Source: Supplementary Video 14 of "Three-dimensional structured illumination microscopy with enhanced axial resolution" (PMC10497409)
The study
The authors develop two ways to sharpen 3D SIM along the depth axis, a mirror-based four-beam method and a deep learning method that can be combined with denoising, and try them on bacteria and on fixed and live cells.

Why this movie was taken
It applies the deep learning route (two-step denoising, then isotropization) to a live Jurkat T cell spreading on an anti-CD3-coated coverslip, a model of early immune synapse formation. Microtubules are labelled with EMTB 3× GFP (grey). The cyan sphere is the manually tracked microtubule organizing center (MTOC); its past path is drawn as a line coloured by time (colour bar, violet 0 s to red 1267 s). One segmented microtubule filament is red. Sphere, line and red are overlays, not extra fluorescent labels. Top: lateral perspective view; bottom: axial y–z view of the same cell. 100 volumes, one every 12.8 s, about 21 min; clock at bottom right. Scale bars 2 µm.

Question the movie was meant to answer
How do the MTOC and the marked filament behave over time, and is there any relation between them?

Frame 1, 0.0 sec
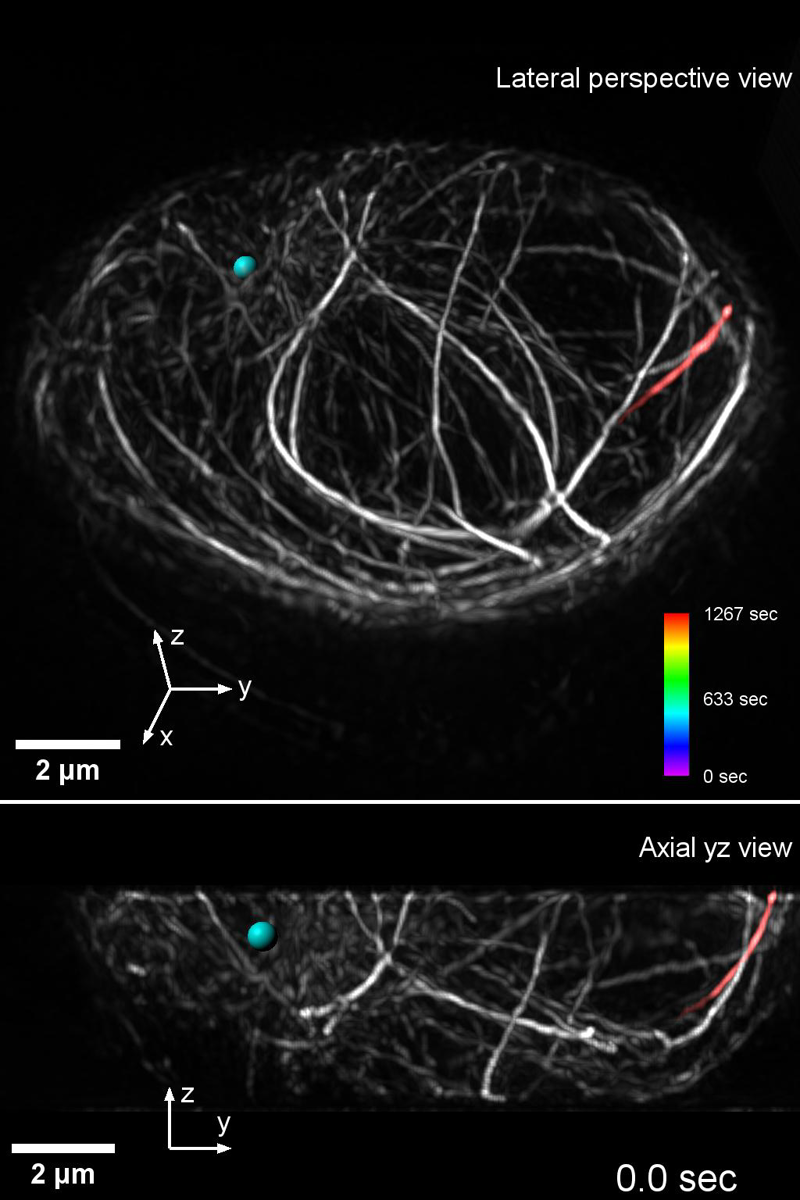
The microtubule network of this T cell is caught early in its response to an activating surface. Anti-CD3 on the coverslip engages the T-cell receptor complex, standing in for an antigen-presenting cell. In other work, this signalling remodels cortical actin and recruits dynein to the contact. Dynein pulls on microtubules there, reeling the MTOC in so that secretion can be aimed at the target. EMTB 3× GFP binds along the microtubule lattice, so it reports filaments and bundles, with the brightest strands probably being bundles.

At time zero the MTOC has not docked at the contact. Assuming the coverslip lies at the base of the axial view, the MTOC sits roughly 3 µm above it, off to one side of the cell within a dense mesh of fine microtubules. Thick, curved microtubules arch around a darker interior, probably the nucleus, and others follow the rounded cortex. The cell narrows toward its base, consistent with incomplete spreading. The marked filament bends along the opposite flank, nearly 10 µm from the MTOC along y, with no visible connection between them.

The movie asks whether the MTOC travels, and whether this distant filament moves with it, as mechanical coupling through the network might predict, or independently.

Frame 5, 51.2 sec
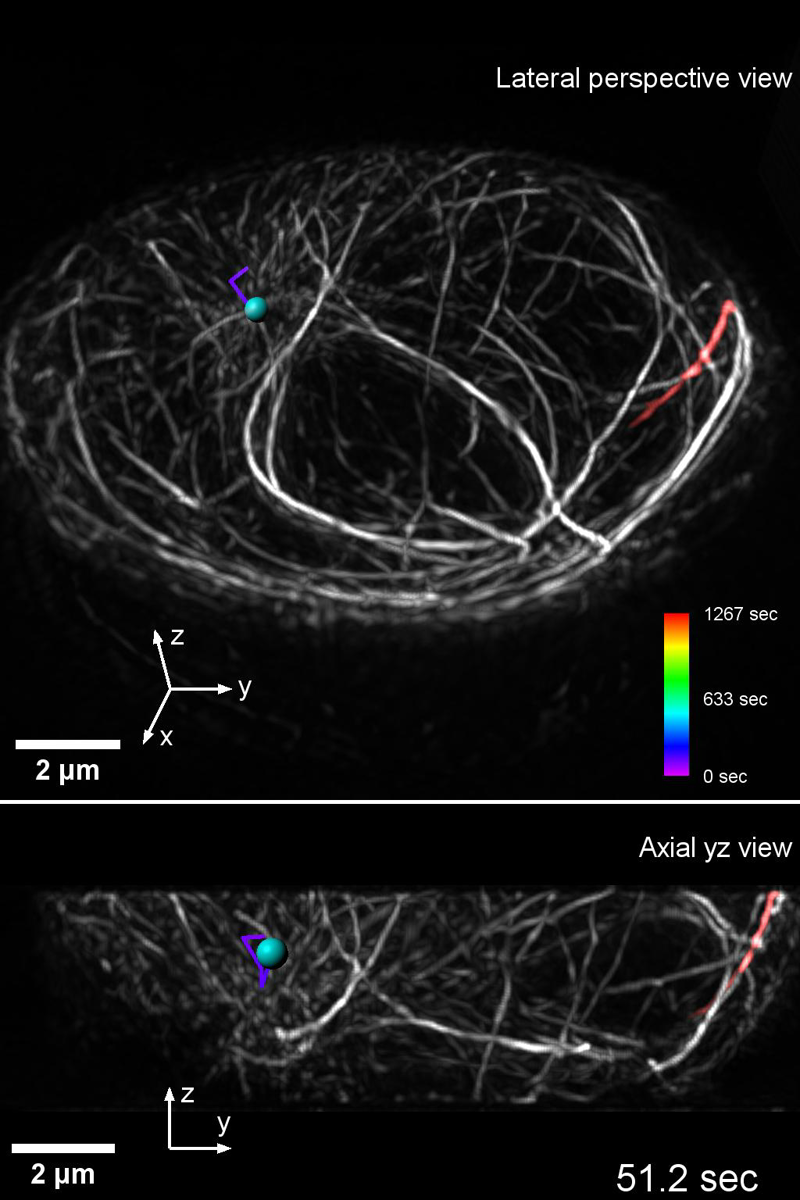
The MTOC is making short, reversible excursions rather than a steady run to the contact. After a small sideways step, it drops about 1 µm toward the presumed coverslip by 38.4 s, then rises more than half of that by 51.2 s. Dynein pulling could drive the descent, with slipping motors or elastic recoil of bent microtubules behind the rebound, though manual tracking adds some uncertainty. Microtubules now converge more clearly on the MTOC.

On the MTOC's side, the cell margin advances roughly half a micrometre and the nearby thick bundles shift the same way, suggesting continued spreading that carries the network along. One long strand crossing the darker interior loses its continuity by 38.4 s, and its upper part fades while its lower piece persists. Breakage or local depolymerization could explain this.

The marked filament keeps its upper end nearly fixed and bends only slightly, so it shows no clear response to the MTOC's dip and rebound.

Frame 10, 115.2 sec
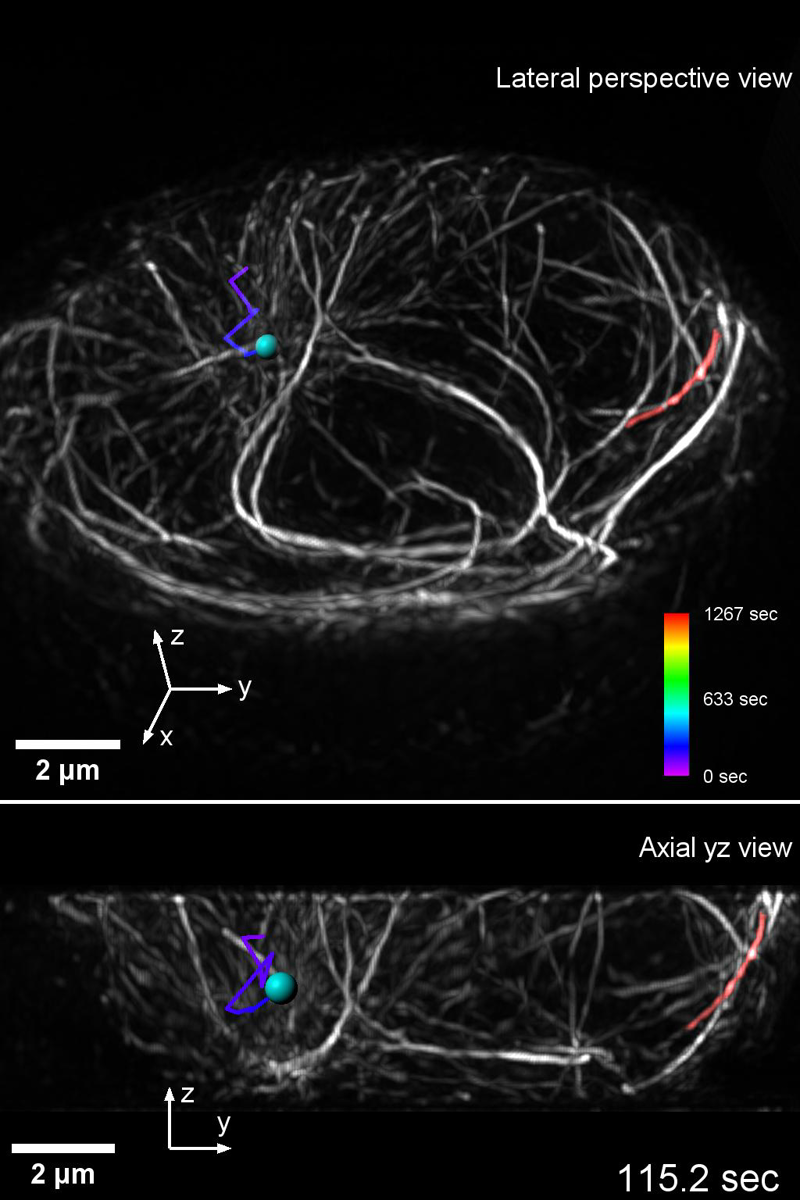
The MTOC makes a second, better-sustained descent toward the presumed contact. It drops about 1 µm within one sampling interval, shifting away from the marked filament, then stays low for roughly 40 s before recovering almost half that height by 115.2 s. This fits intermittent pulling, probably by dynein, against an elastic network. The thick bundle beneath the MTOC also settles by about half a micrometre, and the bundle crossing toward the far flank flattens, so the wider network is moving down as well.

The strand left after the earlier loss of continuity now bends from nearly straight into a hook, then kinks. By 115.2 s the nearby bundle end is crumpled too. Both suggest compression, perhaps from motors sliding microtubules or from the moving network pushing on them.

The marked filament stays put through the MTOC's drop. Only around 102 s does its upper end move down and its curve deepen, a delay that argues against rigid coupling but allows slow, shared network movement.

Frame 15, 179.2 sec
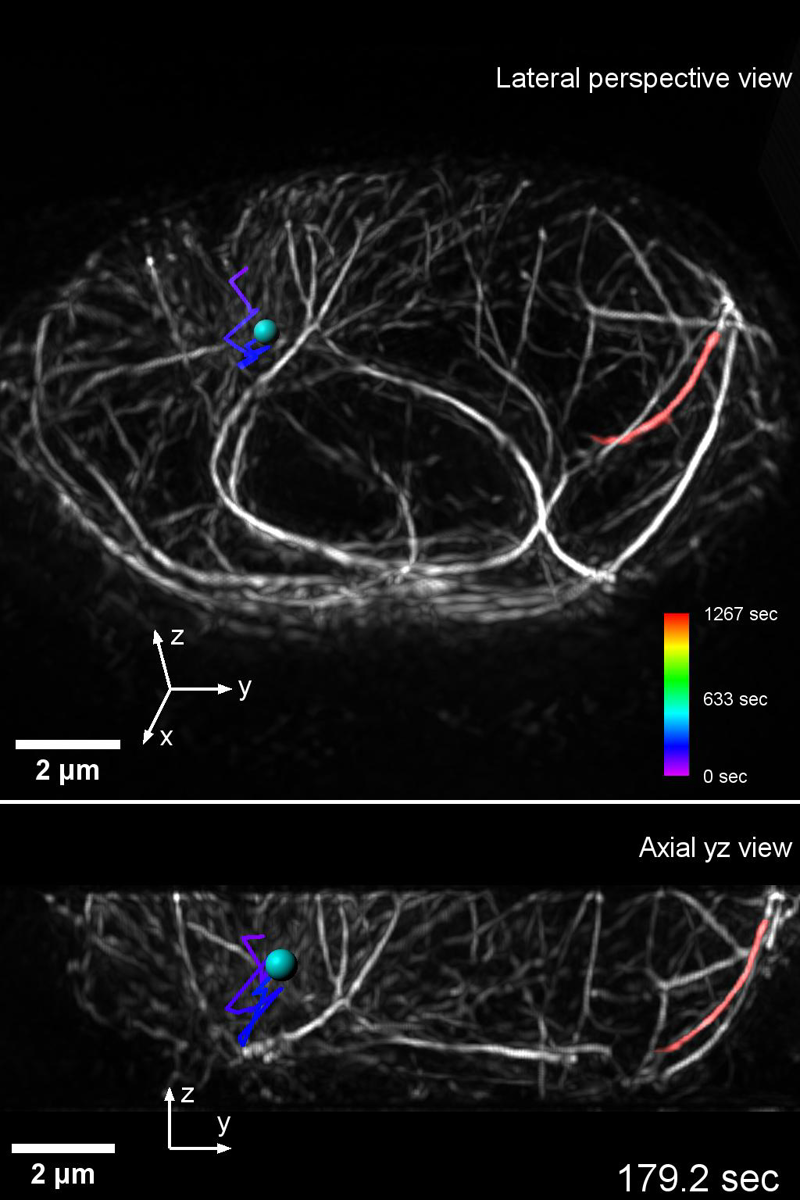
The MTOC makes a third dip and a larger rebound, so it is still oscillating rather than docking. It drops about 1 µm by 128 s, reaches its lowest point at 140.8 s near the thick basal bundle, then springs back by 153.6 s. It rises further by 179.2 s, ending only about half a micrometre below its starting height. This weakens my earlier reading of a better-sustained descent. Brief dynein engagement followed by elastic recoil fits best, though tracking error could exaggerate single steps.

Compression seems to ease: the crumpled bundle end smooths out, and the hooked strand loses its upper arm, leaving a short piece, probably by depolymerization or breakage. The bundle loop around the presumed nucleus widens on the MTOC's side.

The marked filament keeps its upper end nearly fixed while its lower end fluctuates and finishes extended and more curved. Growth or sliding could explain this, as could uncertain segmentation. It does not follow the MTOC's rebound upward. A sharply bent strand becomes prominent beside it from 166.4 s, suggesting local remodelling at that flank.

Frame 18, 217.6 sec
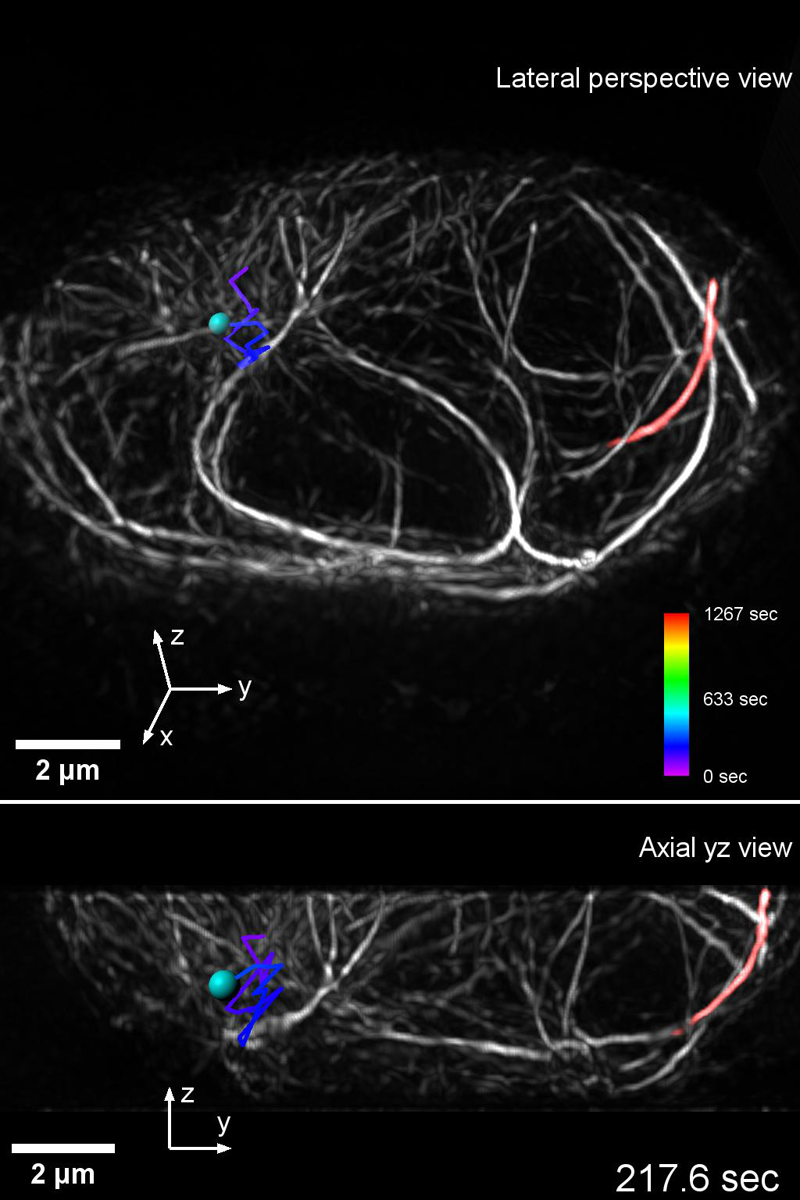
The MTOC switches from bobbing to a sideways excursion. It holds its height until 204.8 s while drifting away from the marked filament, then takes a larger step with a slight dip, for about 1 µm in total. The thick bundle loop around the presumed nucleus shifts the same way by less than half as much, so the MTOC partly moves through the network. Lateral cortical dynein pulling could explain this, with network drift contributing.

The marked filament does not follow. Its upper end extends upward, reaching the top of the imaged volume, while its lower end withdraws toward the flank. Upward sliding fits best, though growth at one end with loss at the other, or segmentation changes, remain possible.

The sharply bent strand beside it moves oppositely, dropping about 1 µm and swinging inward as its corner rounds. Neighbouring microtubules moving in opposite directions argue for local forces, probably motors, rather than rigid transmission from the MTOC.

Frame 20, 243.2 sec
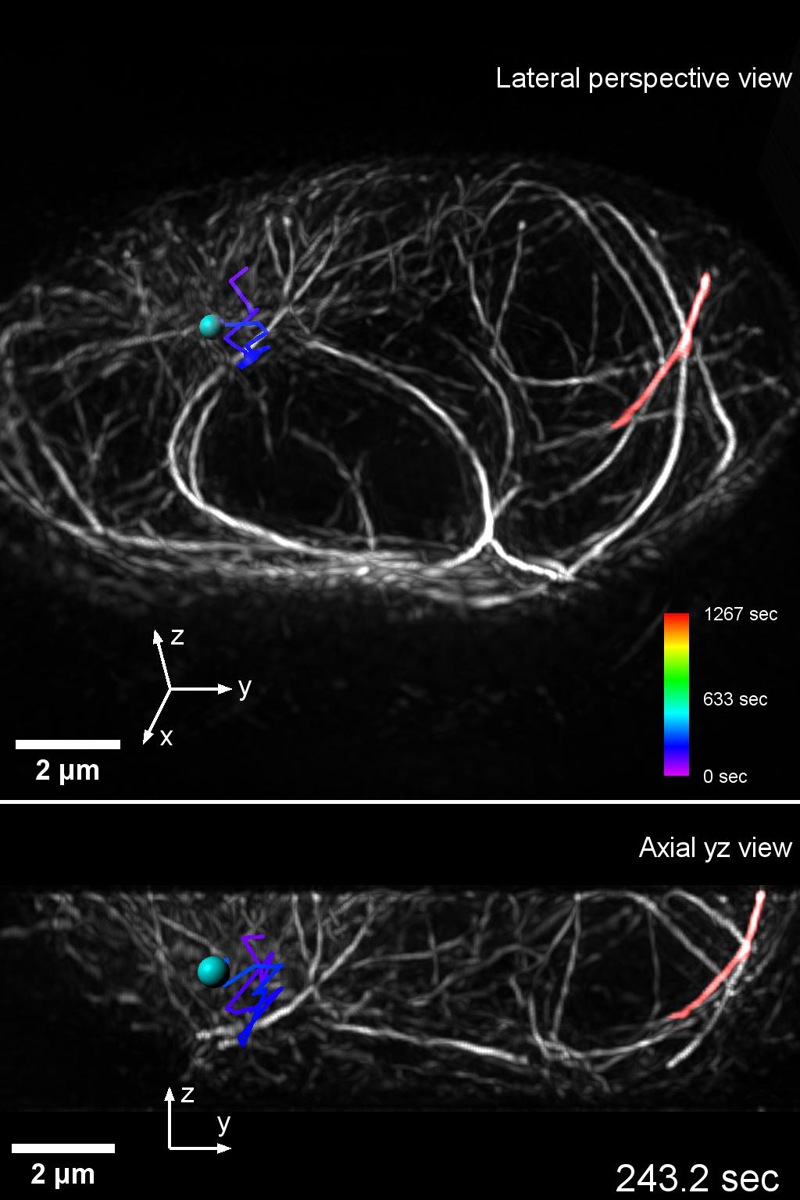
The marked filament now looks as if it is switching between growth and shrinkage at its lower end. By 230.4 s that end reaches about 1.5 µm farther inward and down, then by 243.2 s it pulls back by slightly more, leaving a straighter filament. The upper end barely moves, although the top of the imaged volume may hide its true end. Roughly 0.1 µm/s each way is plausible for dynamic instability, so end dynamics now seem at least as likely as the upward sliding I favoured earlier. A faint strand beyond the shortened tip means segmentation could exaggerate the retraction.

The MTOC rises about half a micrometre, then loses half of that while edging away from the filament. The thick bundles shift the same way by about half a micrometre, partly catching up with its earlier excursion, so network drift probably contributes. At the far flank, a bundle end kinks near the cortex, suggesting local compression.

The MTOC's rise coincides with filament lengthening, but one cycle cannot establish coupling.

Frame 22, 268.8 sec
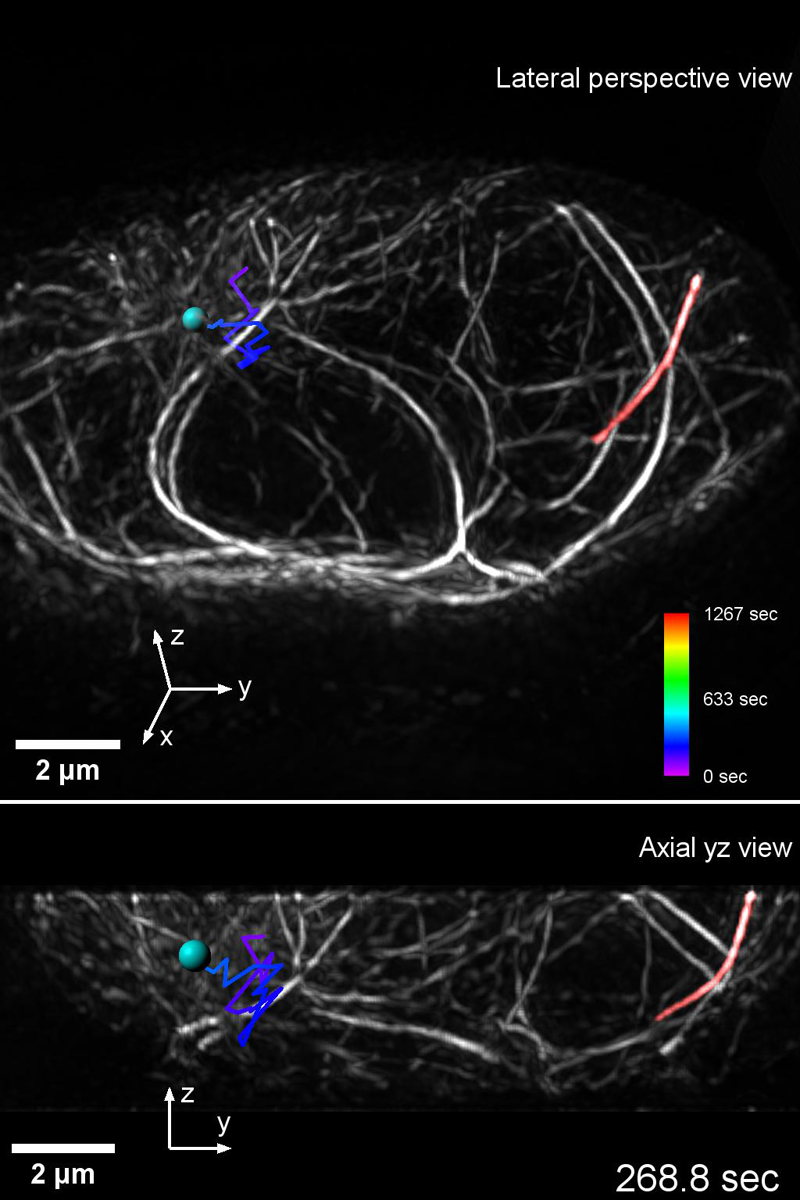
Broad network movement now carries the MTOC sideways. It shifts another 0.3–0.4 µm away from the far flank, while the thick basal bundles and their Y-shaped junction move the same way by about 0.4–0.5 µm. This weakens the case for MTOC-specific lateral pulling during this interval; cortical flow, network contraction or whole-cell drift could all explain it. The MTOC also rises about 0.3 µm without matching lift of the basal bundles, so its height remains partly independent.

The marked filament's upper end follows the lateral drift by only about 0.2 µm. Its lower end extends farther inward and down by 256 s, then withdraws slightly as the filament bends again where it overlaps the flank bundle. Modest growth and shortening, or bending, remain possible.

Beside it, the sharply bent strand fades from its upper arm onward, probably through depolymerization or unbundling. The shared lateral motion therefore suggests common network transport, not direct MTOC–filament coupling.

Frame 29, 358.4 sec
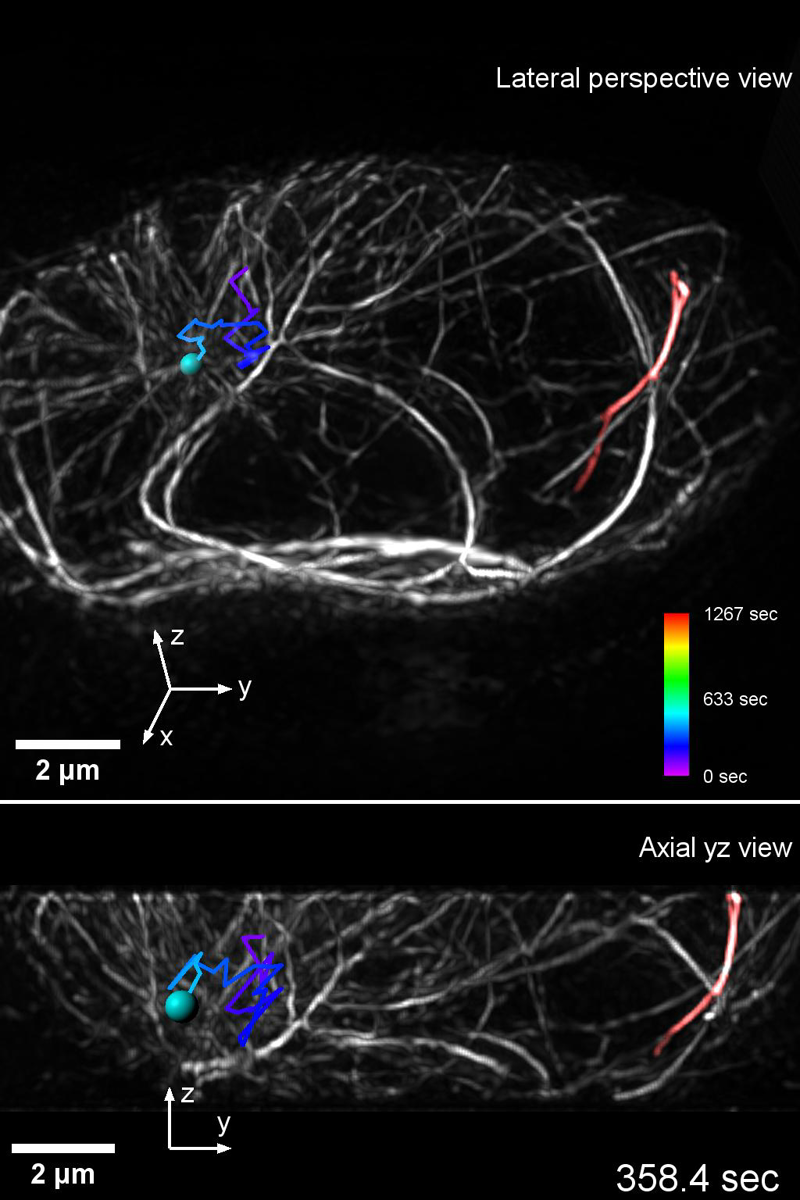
The MTOC keeps dipping and rebounding, but the network beneath it settles gradually, so two motions now seem superimposed. The MTOC drops about 0.6 µm and moves 0.5 µm farther from the marked filament by 281.6 s, pauses, and is back at its starting height and close to its starting place by 320 s. It then falls about 1 µm by 358.4 s, still above its earlier minimum. Meanwhile the thick bundles below it descend by roughly half a micrometre or more. Intermittent dynein pulling on a slowly settling or flattening network could explain both.

Microtubules radiate more clearly around the MTOC, and long strands fan across the upper cell. The basal bundles splay apart, and their Y-shaped junction becomes a sharp kink, suggesting unbundling and local compression.

The marked filament's lower end shortens by 307.2 s, then extends downward again by 320 s and bends. Its length does not track MTOC height consistently: it shortens and then lengthens during the MTOC's rise, and stays long as the MTOC falls. This argues against simple coupling. Its lower end also crosses neighbouring strands at the close, and the final fork at its upper end probably reflects overlapping filaments joined by segmentation.

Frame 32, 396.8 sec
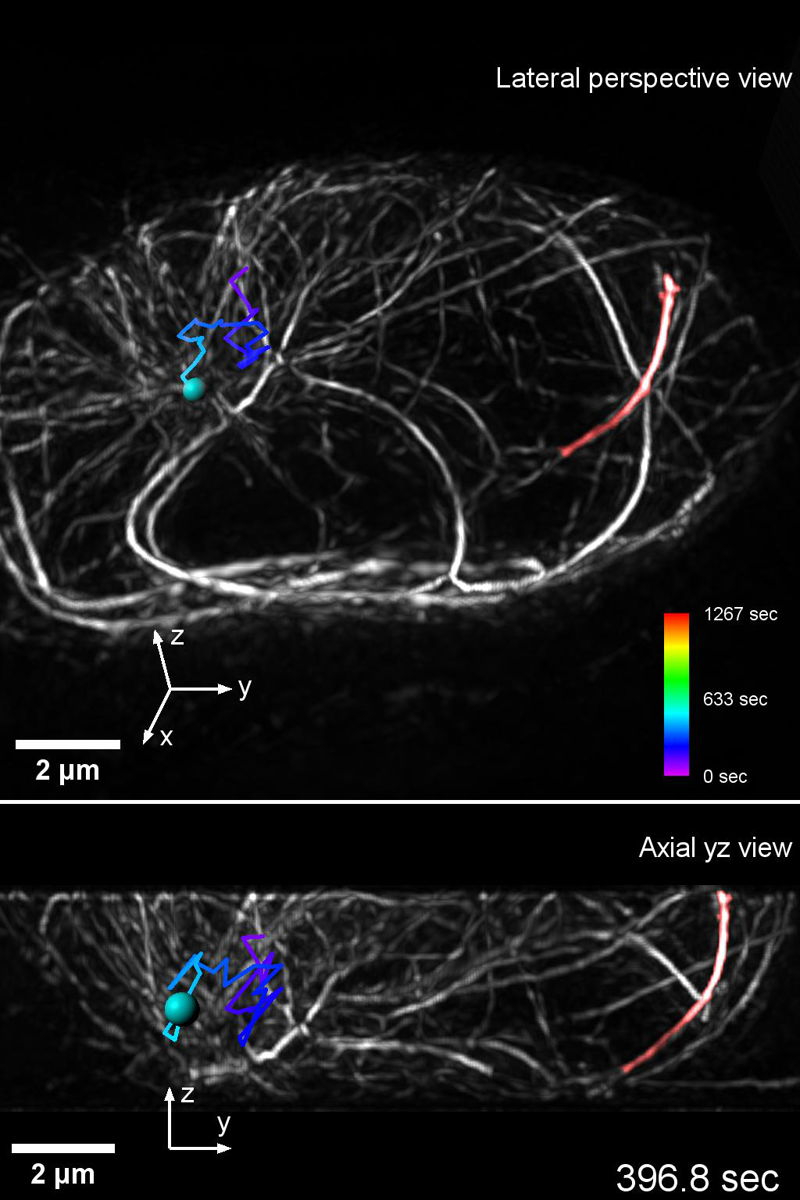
The MTOC completes another dip and rebound. It drops about 0.5 µm by 371.2 s, reaches nearly its lowest height so far at 384 s, and is back at its starting height by 396.8 s, so it still has not docked. Because the perspective view does not show that rise, the MTOC probably also moved along x, toward the thick bundle loop. The bundle beneath it changes from a smooth arc to a kink during the rebound. That fits local buckling as motor forces and elastic recoil push on the network.

The loop and basal junction shift by roughly 0.3–0.4 µm in the perspective view but descend little axially, pointing mainly to lateral network drift.

The marked filament loses its lower bend by 384 s, becoming a smooth arc whose tip lies deeper and farther inward. Swinging, tip regrowth or a segmentation switch between neighbouring strands could explain this. The tip stays low as the MTOC rises, again arguing against tight coupling.

